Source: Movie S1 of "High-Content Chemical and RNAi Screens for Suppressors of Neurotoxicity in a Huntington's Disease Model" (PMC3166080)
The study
The authors express a fragment of human Huntingtin (588 amino acids plus a polyglutamine tract, tagged with mRFP) in Drosophila neurons. They screen small molecules and RNAi against kinases and phosphatases in primary neuron cultures, looking at Huntingtin aggregates and neurite shape, and then test selected candidates in whole animals.

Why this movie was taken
It belongs to the whole-animal genetic tests of lkb1, which encodes a kinase upstream of the mTOR/Insulin pathway. The animals are adult Drosophila of genotype Elav-c155-GAL4; UAS-Htt138QmRFP1 / lkb1-4A4-2: the pan-neuronal driver Elav-c155 expresses Huntingtin with an expanded tract (138Q) from a strongly expressing line, and one copy of lkb1 carries a null allele. It is a single-view, ordinary colour film of whole flies on a dark surface, 320 by 240 pixels; no fluorescence channel is shown. Frame interval, duration and scale are not stated.

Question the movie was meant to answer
What do adult flies of this genotype look like, and how do they behave?

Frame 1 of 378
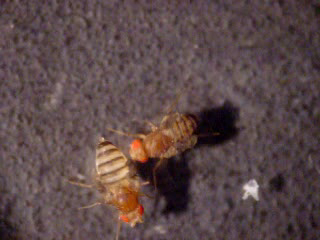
These adult flies carry a toxic protein throughout their nervous system. Elav-c155 drives Huntingtin with 138 glutamines in neurons, where such fragments misfold, aggregate and impair cell function. Behaviour is the readout: brain commands reach motor circuits in the thoracic ganglia, leg motor neurons drive the muscles, and sensory feedback from the legs keeps the body balanced. The test is how the flies look and move when one copy of lkb1, a kinase gene upstream of mTOR/Insulin signalling, is lost. With no control in view, this film alone cannot show rescue.

Both flies have completed metamorphosis, with formed eyes, legs and banded abdomens; the one with the darker, blunter abdominal tip is probably male, the pale, pointed one female. They rest back-up with legs splayed. Neither shows flat wing blades reaching past the abdomen; the male instead carries short, crumpled pads beside it. In Drosophila, neurons releasing the hormone bursicon trigger wing expansion and cuticle tanning after eclosion, so Huntingtin probably disrupted that programme, although very recent eclosion or damage could look similar. Eye colour reflects pigment, not mRFP, and aggregates are not visible here. One frame cannot tell whether the flies can walk or keep their balance.

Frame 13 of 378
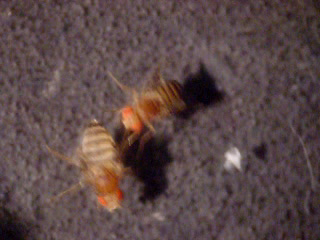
Both flies can still drive their legs, so the path from thoracic motor neurons to leg muscles works at least in part despite pan-neuronal Huntingtin. The male repositions first: his legs on the side away from the female swing into a wider stance, a foreleg on the other side comes forward beneath his head, and his head and body turn a little. The female then moves the legs nearest him, and one extends outward. Both stay back-up, which suggests postural control is adequate at rest.

The legs shift and reset without carrying either fly clearly away. This could be poorly coordinated stepping caused by Huntingtin, but normal flies also adjust their legs when standing close together, and touch on leg bristles can trigger such movements. The later, larger displacement is mostly passive: the white fragment beside them moves the same way, so their support was probably moved. It is not evidence of walking. The male's wings remain crumpled.

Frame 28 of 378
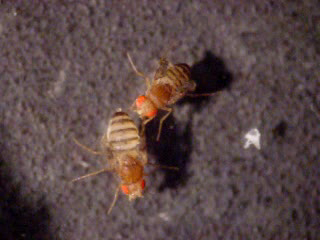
The flies are making small, active postural movements rather than walking. The female's leg facing the male, probably a middle leg, swings out, draws back and extends again before settling slightly forward, while her opposite foreleg appears planted ahead by the end. Her thoracic circuits can therefore still alternate flexor and extensor muscles. Repeating the swing could mean she searched for a foothold or responded to the male's touch; Huntingtin may also have degraded the proprioceptive feedback that tells her a leg has landed.

The male pivots modestly, with a hind leg braced out, and the gap between his head and her abdominal tip narrows. His foreleg reaches along her flank. Males of this species taste females with their forelegs in courtship, but incidental contact fits equally well. Both flies drift with the white fragment, so most of their displacement is again passive. His wings remain unexpanded on both sides, favouring an expansion defect over one-sided damage.

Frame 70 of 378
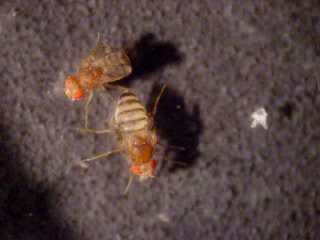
The male's nervous system now produces real locomotion. After a pause with almost no leg movement, he goes forward in two quick bursts, each fast enough to blur, with a short halt between them while he is behind the tip of the female's abdomen. He ends about one body length from his start. The white fragment barely shifts, so this displacement is active. His thoracic circuits can still coordinate several legs, stop and restart, and hold him upright, despite Huntingtin in his neurons. The abrupt start after rest suggests a descending command or a touch response, but normal flies also walk in bouts. Passing her without turning to follow weakens the courtship reading.

The female stays in place but extends a hind leg backward on the side he came from. One of his trailing legs crosses it during the halt, so a reaction to contact is likely, though bracing would look the same.

His wrinkled wings now lie over his abdomen, so the pads are larger than they looked earlier. A shift this quick probably reflects hinge movement or his turned posture, rather than wing expansion, and they remain crumpled.

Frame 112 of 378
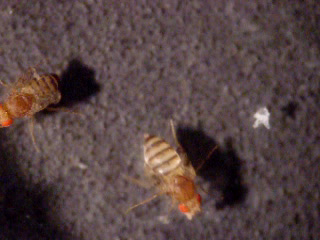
Both flies now walk, so the female's motor circuits, until now seen only shifting legs, can also propel her. The male goes first: after a brief pause he draws away with a trailing hind leg extended past her abdominal tip, advances about one body length in two short bursts with a rest between, and then stands. Averaged over the interval this is slower than his earlier surge, so he can vary his pace. She stays almost still until his second burst, sets off during it, covers a little under half a body length and veers to her left. The white fragment barely moves, so both displacements are active.

Neither fly tips over, which implies that leg feedback and thoracic pattern generators still keep walking balanced despite Huntingtin. Her start might follow touch, because one of his legs reaches as far as hers between the bursts, though chance timing is possible. They diverge, which further weakens courtship. Whether stepping is a normal tripod cannot be resolved here.

Her banded abdomen remains uncovered as she walks, so her wings probably failed to expand too.

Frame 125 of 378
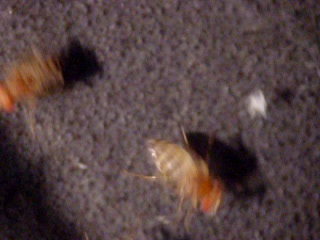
The female walks in short bouts rather than continuously, so her nervous system is still starting, stopping and steering her legs. She takes a small step forward, halts with a foreleg reaching ahead, and stays nearly still. She then turns to her left: her head swings left while her abdominal tip swings the other way, and legs on her right come forward. Such a turn normally needs different leg movements on the two sides, set by descending commands from the brain to the thoracic circuits. She stays upright, so Huntingtin has not abolished that control. Pausing is also normal in flies and does not by itself indicate disease.

The male mostly stands, his body shifting slightly backward while a leg stays planted, probably a postural adjustment. The final blur also affects the inert fragment, so it is not tremor or a startle surge.

Small folded pads beside the base of the female's abdomen strengthen the case that her wings failed to expand.

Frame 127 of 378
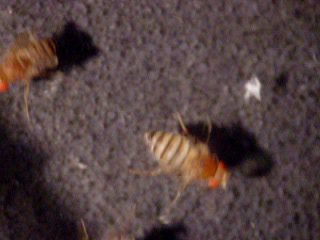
The female continues her left turn, so her thoracic circuits are still driving her legs unequally on the two sides. Relative to the white fragment, her head swings left and slightly forward, and her abdominal tip shifts the other way. Her left legs stay almost fixed against the surface, while a leg on her right now points sideways and slightly back instead of forward. That fits outer-side legs pushing around an inner-side pivot, though blur hides the stroke itself. She remains upright.

The male does not walk; his displacement matches the fragment's and is passive. The same shift exposes more of what is probably a third fly at the edge.

The female's abdominal bands are crisp now that the blur has passed. Such melanised bands mean her cuticle has darkened at least partly, which makes very recent eclosion a less likely explanation for her small wings and favours failed expansion, without proving a bursicon defect.

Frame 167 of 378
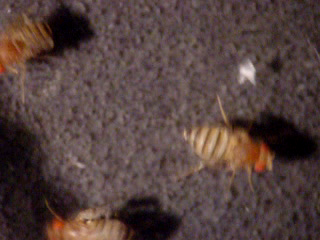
The female's nervous system keeps combining forward steps and turns in short bouts. She first advances slightly with little change in heading, stands almost still, then turns left again while moving forward: her head swings left and her abdominal tip shifts right. She resets legs on both sides during the turn and ends with a broad stance. This repeat supports intact descending steering control and thoracic coordination, since her position changes relative to the white fragment. The final shift and blur also affect the fragment and are not tremor.

The earlier suspicion of a third fly is now confirmed. It reaches forward with a foreleg early and then keeps that leg planted and its body in place while other legs work: one is laid along the wing pad, one trails behind the abdomen, and later one is lifted above the back. This fits hind-leg grooming better than rebalancing. Crumpled pads on its back suggest unexpanded wings too. The same defect in three animals favours a shared cause over individual injury, but cannot separate Huntingtin from lkb1 loss. The male stands still, so activity differs between animals.

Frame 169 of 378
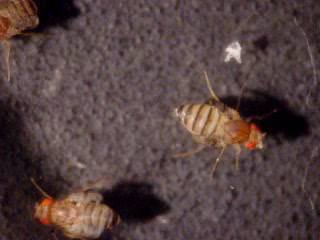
The flies make almost no new movement. The female appears to hold the broad stance she reached after her turn, with three legs now distinguishable on each side. Her thoracic circuits and leg muscles still support her upright at rest. Nearly all the displacement is passive, because all three flies move with the white fragment. Her body may have edged forward over planted right legs, but blur in the earlier frame makes so small a change uncertain.

The third fly is now seen almost whole. It stands upright with a foreleg held out beside its head, and its dark, blunt abdominal tip suggests a male. Crumpled, pale wing tissue lies over the front of his abdomen, while the female has small folded pads at her sides. His wings therefore formed but did not flatten into blades, which strengthens the case for failed expansion rather than missing wings. Impaired bursicon-releasing neurons remain a plausible cause, but this film cannot test that.

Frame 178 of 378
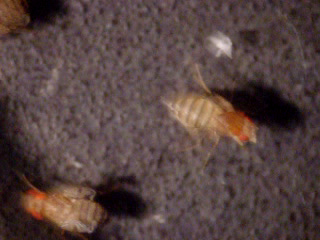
The third fly is probably grooming with his hind legs, which strengthens the earlier suspicion. A leg beside his right wing pad lifts forward toward the wing base, then legs blur and extend together behind his abdomen, and a similar backward extension appears again on his right. In normal flies, thoracic circuits alternate hind-leg sweeps over the wings and abdomen with rubbing the two legs together. His outstretched foreleg hardly moves and he stays upright, so the remaining legs support him during this. Repeated kicks from poor footing remain possible, because the strokes are too fast to resolve.

His right wing pad shifts away from the abdomen, uncovering more of its bands. The legs may have pushed it, or hinge muscles moved it, but it stays crumpled and unexpanded.

The female does not travel; she draws her right hind leg in, and later her right foreleg is no longer visible beside her head, probably tucked under. The closing blur also affects the inert fragment, so it is not tremor.

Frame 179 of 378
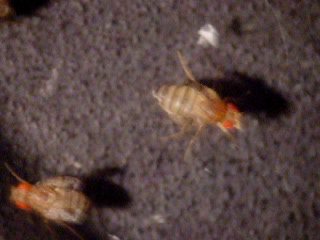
Little new happens: all three flies hold their postures, and nearly all their displacement is passive, shared with the large white fragment. Faint marks near the third fly stay put while he, the other flies and their shadows shift together. Those marks belong to a surface beneath, so the flies stand on a support that is sliding over it, and this is not him walking.

The female's right foreleg, folded under her just before, now reaches forward beside her head again. Folding a foreleg and putting it out while the rest of the body holds still is a small step or the start of a head sweep; one cycle cannot separate them. She stands on splayed legs, so her motor circuits still maintain support between bouts.

The third fly shows no clear new hind-leg stroke, which fits a pause in probable grooming, though one interval cannot establish that it has ended. His foreleg stays extended, and legs on his left now come into view, angled outward and back. Both wing pads remain crumpled beside a banded abdomen, again consistent with failed expansion.

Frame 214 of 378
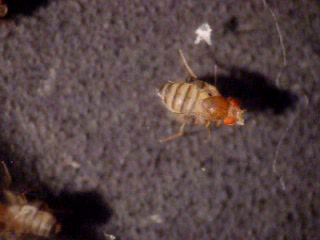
The third fly goes from probable grooming to abrupt movement. A hind leg first lies across his wing pads, the right pad is then pushed upright, and the leg bends in beneath it, leaving a gap; a left leg also stretches out behind several times. Working over and then under the pad makes grooming more likely than poor footing. He pauses with his head and outstretched foreleg in place. Then his wing pads and abdomen blur while the head and foreleg stay sharp, so the back of the body or the pads are shaken before he goes anywhere; a wing-beat attempt is one guess. He then shoots forward and to his left by between a third and half a body length, taking his head out of view. The white fragment scarcely moves, so this is active. The trigger is unknown, and his partly hidden legs prevent any judgement of gait.

The female stays in place but draws in her right middle leg, then her right foreleg, while her hind legs hold their stance. She remains balanced, implying adequate postural feedback. Her sharply defined thorax is brown and her abdominal bands dark, so tanning has progressed although her wings remain small and folded, further favouring failed expansion over recent eclosion.

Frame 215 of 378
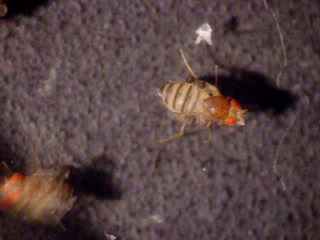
The third fly reverses abruptly, probably in a backward and rightward lurch of up to about half a body length that undoes much of his last advance. His head and both eyes come back into view while his abdomen smears along a diagonal, and his shadow moves with him. The white fragment and the female barely shift, so the motion is his own. Such speed fits a rapid, near-synchronous push by several legs, perhaps a startle-like retreat, a slip or a hop. I cannot tell whether his feet left the surface. A second fly entering is less likely but not excluded. Coming straight after his sudden advance, the reversal makes the two moves look like one unsteady lurch out and back, though any Huntingtin contribution is a guess.

Ragged pale points flank his abdomen, probably wing-pad tips held outward; blur prevents separating active wing movement from body motion. The female holds her splayed stance without a visible reaction.

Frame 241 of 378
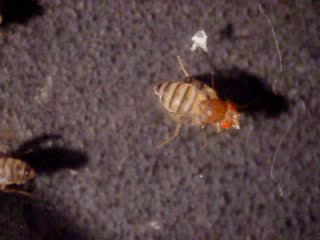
The female is probably grooming her head. Her left foreleg extends past her eye, folds back against the head, reaches far out again and withdraws, while her head rolls enough to hide and re-expose the left eye. Her middle and hind legs hold their stance. In normal flies, thoracic circuits drive repeated foreleg sweeps over the eyes while neck muscles turn the head to meet them. Searching for a foothold is possible, but the head movement favours grooming.

The third fly recovers from his lurch standing upright, so he kept or quickly regained his balance. He pauses, edges forward, then moves faster, blurring while the female stays sharp, and leaves only his abdominal end in view. Drift accounts for little of this, so he is walking again, veering slightly left. His crumpled pads lay along both flanks at first; the exposed abdomen later suggests they were lifted or shifted, not expanded. Huntingtin has not abolished grooming or recovery, though neither shows normal performance.

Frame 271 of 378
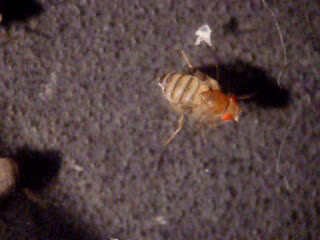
The female's thoracic circuits keep running what is probably head grooming. Her head dips and rolls to her right, hiding most of the left eye, and her right foreleg curls in beneath it. The head then returns and her left foreleg reaches out past the eye before partly withdrawing. Repetition with both forelegs, paired with head rolls, favours grooming over a search for a foothold. Her other visible legs support her with little change of stance, and most of her small displacement is shared with the white fragment.

The third fly makes a short reversal: he backs and swings his abdomen, showing more of its bands and a crumpled right pad, holds briefly, then draws forward again by about a fifth of a body length. His left hind leg stays trailed behind through this, probably as a brace, before it leaves its position. At the end he alone blurs, so he is moving actively again. Normal repositioning or unsteadiness could explain this back-and-forth; with his front half out of view, his gait cannot be judged.

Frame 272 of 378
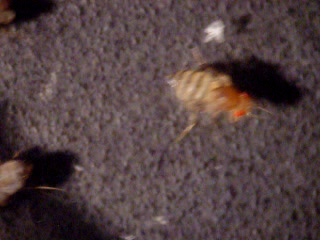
The female probably continues grooming. Her left foreleg, which reached out beside the left eye, now seems to lie across the front of her head, pointing ahead. In normal flies, such an inward swing ends a foreleg sweep over the eye and antennae, although reaching for a foothold would look similar and blur obscures the path. Both hind legs keep their splayed stance while almost all her body displacement matches the white fragment's, so she is being carried with her support and is not walking.

The third fly shows more active movement. His left hind leg extends straight backward, and his abdominal end comes further into view than the shared drift explains, suggesting a slight retreat. The previous alternation of backing and advancing therefore probably continues, as repositioning or unsteadiness; the step is too small and blurred to choose. The fly at the other edge is also displaced passively, with no clear behaviour of its own.

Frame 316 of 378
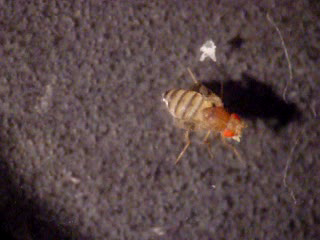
The female is still probably grooming, now around the front of her head. Both forelegs reach ahead of her face, the left one then extends past her eye, and later a pale structure stands out in front of her eyes. It persists even when her right foreleg extends separately at the end, so it is more likely her proboscis, partly extended, than a leg tip. In normal flies, forelegs sweep the proboscis during grooming, though tasting the surface could look similar. Her middle and hind legs hold their stance, and her displacement follows the white fragment's, so thoracic circuits free the forelegs while the other four support her. The right foreleg's return toward the surface may end the bout.

Both males depart actively. The third fly pulls in his trailing hind leg, advances and veers left, continuing the walking that had alternated with retreats. When the shared shift briefly uncovers that area again, a banded hind end, almost certainly his, lies about half a body length further along. The first male also leaves view; his shadow returns with the same shift and then withdraws while the fragment holds still, so he is walking as well.

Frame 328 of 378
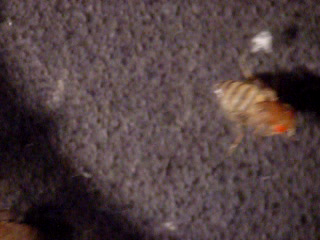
The female's thoracic circuits keep her head-grooming programme running, so my suggestion that the right foreleg's return might end the bout looks wrong. She draws that leg back from its reach, curls it beneath her head and then tucks it out of clear view, while her body holds its position. In normal flies, this withdrawal carries the foreleg's bristles over the eye and mouthparts. The pale structure at her face stays ahead of the right eye throughout, supporting a partly extended proboscis rather than a leg tip. Later her left eye is no longer distinguishable; another head turn would fit grooming, but blur could also hide it.

Both hind legs keep their splayed stance and nearly all her displacement matches the white fragment's, so she is carried passively. Huntingtin has not prevented sustained support during foreleg movement.

A brown body with folded wing tissue comes in at the edge. It lies where the third fly was heading when he left, so it is probably him, brought back by the shared shift.

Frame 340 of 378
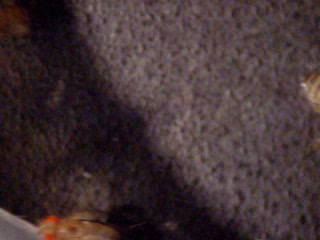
The fly at the edge now shows both eyes, a banded abdomen and crumpled tissue along its right side, beside a smooth grey object. It is probably the third fly: it lies on his path, and the small dark patch on its thorax was visible on him as he recovered from his lurch. He keeps pace with the female's displacement, so he is carried in by the shared shift and does not walk. A thin foreleg comes up beside his head and another leg reaches out beside the wing pad; postural adjustment or grooming would both fit. His thorax looks paler than the female's, so incomplete tanning remains possible in this animal, though lighting could explain it.

A further fly shows only its banded hind end, and is probably the first male, who left on that side. He moves outward about a quarter of a body length against the shared shift, with a leg briefly trailing, so he is probably walking.

The female puts a foreleg out ahead of her eye again, consistent with continued grooming, while her visible hind leg stays planted. Her front then passes out of view passively, leaving only the tip of her abdomen.

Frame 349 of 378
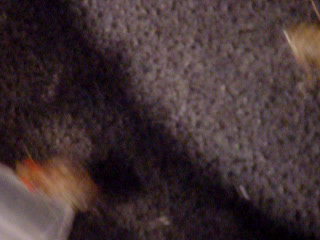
The third fly, beside the grey object, is holding a stance. His right foreleg stays angled out past the eye at nearly the same angle throughout, and a second leg, probably a middle leg, reaches sideways to the surface and stays there until blur hides it. This steadiness favours planted support legs over the grooming I considered earlier, so his leg motor neurons are still maintaining posture despite Huntingtin. Before the blur, dark-edged, wrinkled tissue lies over his back: a wing that formed but failed to flatten, again matching the other flies.

The first male still shows a banded hind end, with pale ragged wing tissue beside it and a leg trailing, until the shift removes him.

Late in the interval the whole group is displaced passively. The third fly moves with the object beside him, and the female, whose pale abdominal tip has stayed in view at the opposite edge, shifts by the same amount, so neither is walking. The streaking of both is therefore not tremor.

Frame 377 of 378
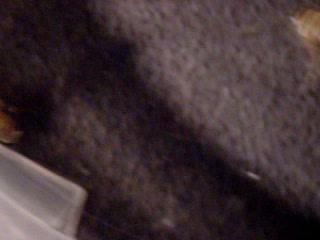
The third fly leaves his stance beside the grey object and walks forward, so his thoracic circuits can turn steady support into propulsion. He advances slowly at first, then faster, covering roughly one body length or slightly more relative to the object before only his rear end remains visible. His right foreleg and another right leg change position while his left legs lie across the object's edge. If they bear on it, sensory feedback is coping with uneven footing. He stays upright, though his gait cannot be resolved.

Crumpled wing tissue flanks both sides of his banded abdomen, again fitting bilateral failed expansion. The female, at the opposite edge, stands still with a hind leg extended; her late displacement is passive, and no wing blade covers her abdomen.

To the end, flies of this genotype walk and stand upright, with small, unexpanded wings in those seen clearly. Without lkb1-normal Huntingtin controls, neither the preserved movement nor the wing defect can be assigned to lkb1.

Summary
Elav-c155 drives Huntingtin with 138 glutamines in the neurons of these flies, which also lack one lkb1 copy. Their behaviour tests the path from brain commands through thoracic leg circuits to muscle, with sensory feedback maintaining balance. Times are frame numbers because no interval is given.

Two flies first stood and shifted their legs (1–28). The male then advanced about one body length in two bursts (by 70) and another in the next interval, while the female walked a little under half a body length by 112 and turned left (112–167). A third fly, probably male, groomed his hind body and wing pads (probably; 142–205), shook and shot forward (208–214), lurched back (215) and recovered (by 241). The female stood on her middle and hind legs while probably grooming her head (215–329). Both males walked out of view (by 316). A fly that is probably the third one reappeared beside an object, held his stance, then walked off (340–377). Much other displacement was passive: flies and fragments slid together over a fixed base. Flies seen clearly had small, crumpled or folded wings and banded abdomens. No fly was seen to fall onto its back.

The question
The movie answers the question partly. Flies of this genotype have formed eyes, legs and banded abdomens but wings that appear unexpanded (frames 1, 169 and 217 show this best). They stand upright, walk in bouts, turn and probably groom. Walking is supported by intervals 28–70, 70–112 and 349–377, turning by 112–167, and probable grooming by 142–205 and 215–329.

Activity differs between animals, and one abrupt lurch (208–215) might reflect unsteadiness. Only three flies need be involved, so this is a small sample. Gait, speed, climbing and flight cannot be judged. Without Huntingtin flies carrying normal lkb1, or healthy controls, the film cannot show whether losing one lkb1 copy improves anything.

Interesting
1. Wings stay small although abdomens are banded and the female's thorax looks brown (1, 169, 214). Huntingtin may impair bursicon neurons or their targets: in other work, disturbing these neurons during metamorphosis gives viable adults with permanently unexpanded wings [PMC3892163], and neurons must respond to bursicon for wings to expand [PMC7029472]. Dark bands do not show that bursicon signalling worked, because receptor mutants darken late and end darker than normal [PMC7029472]. Losing an lkb1 copy could also contribute, since raised TOR activity in these neurons blocks expansion too [PMC3892163]. I am fairly confident of the defect but not of its cause. Test: score wings by age in all control genotypes, restrict Huntingtin to bursicon neurons, and measure bursicon release.

2. The female's head grooming recurs over a long stretch, with a pale structure at her face that is probably a partly extended proboscis (308–328). This could be normal grooming, or weak control of grooming arrest or proboscis retraction. Confidence is low. Test: time grooming after dusting and film proboscis movements at higher resolution, against controls.

3. The third fly's pads and abdomen shake while his head is still, then he shoots forward, reverses within one frame interval and recovers (209–241). This could be an attempted take-off without usable wings, startle, a slip or poor coordination. The event is real; its cause is unknown. Test: track legs and wing pads with high-speed video and compare lurch rates across genotypes.

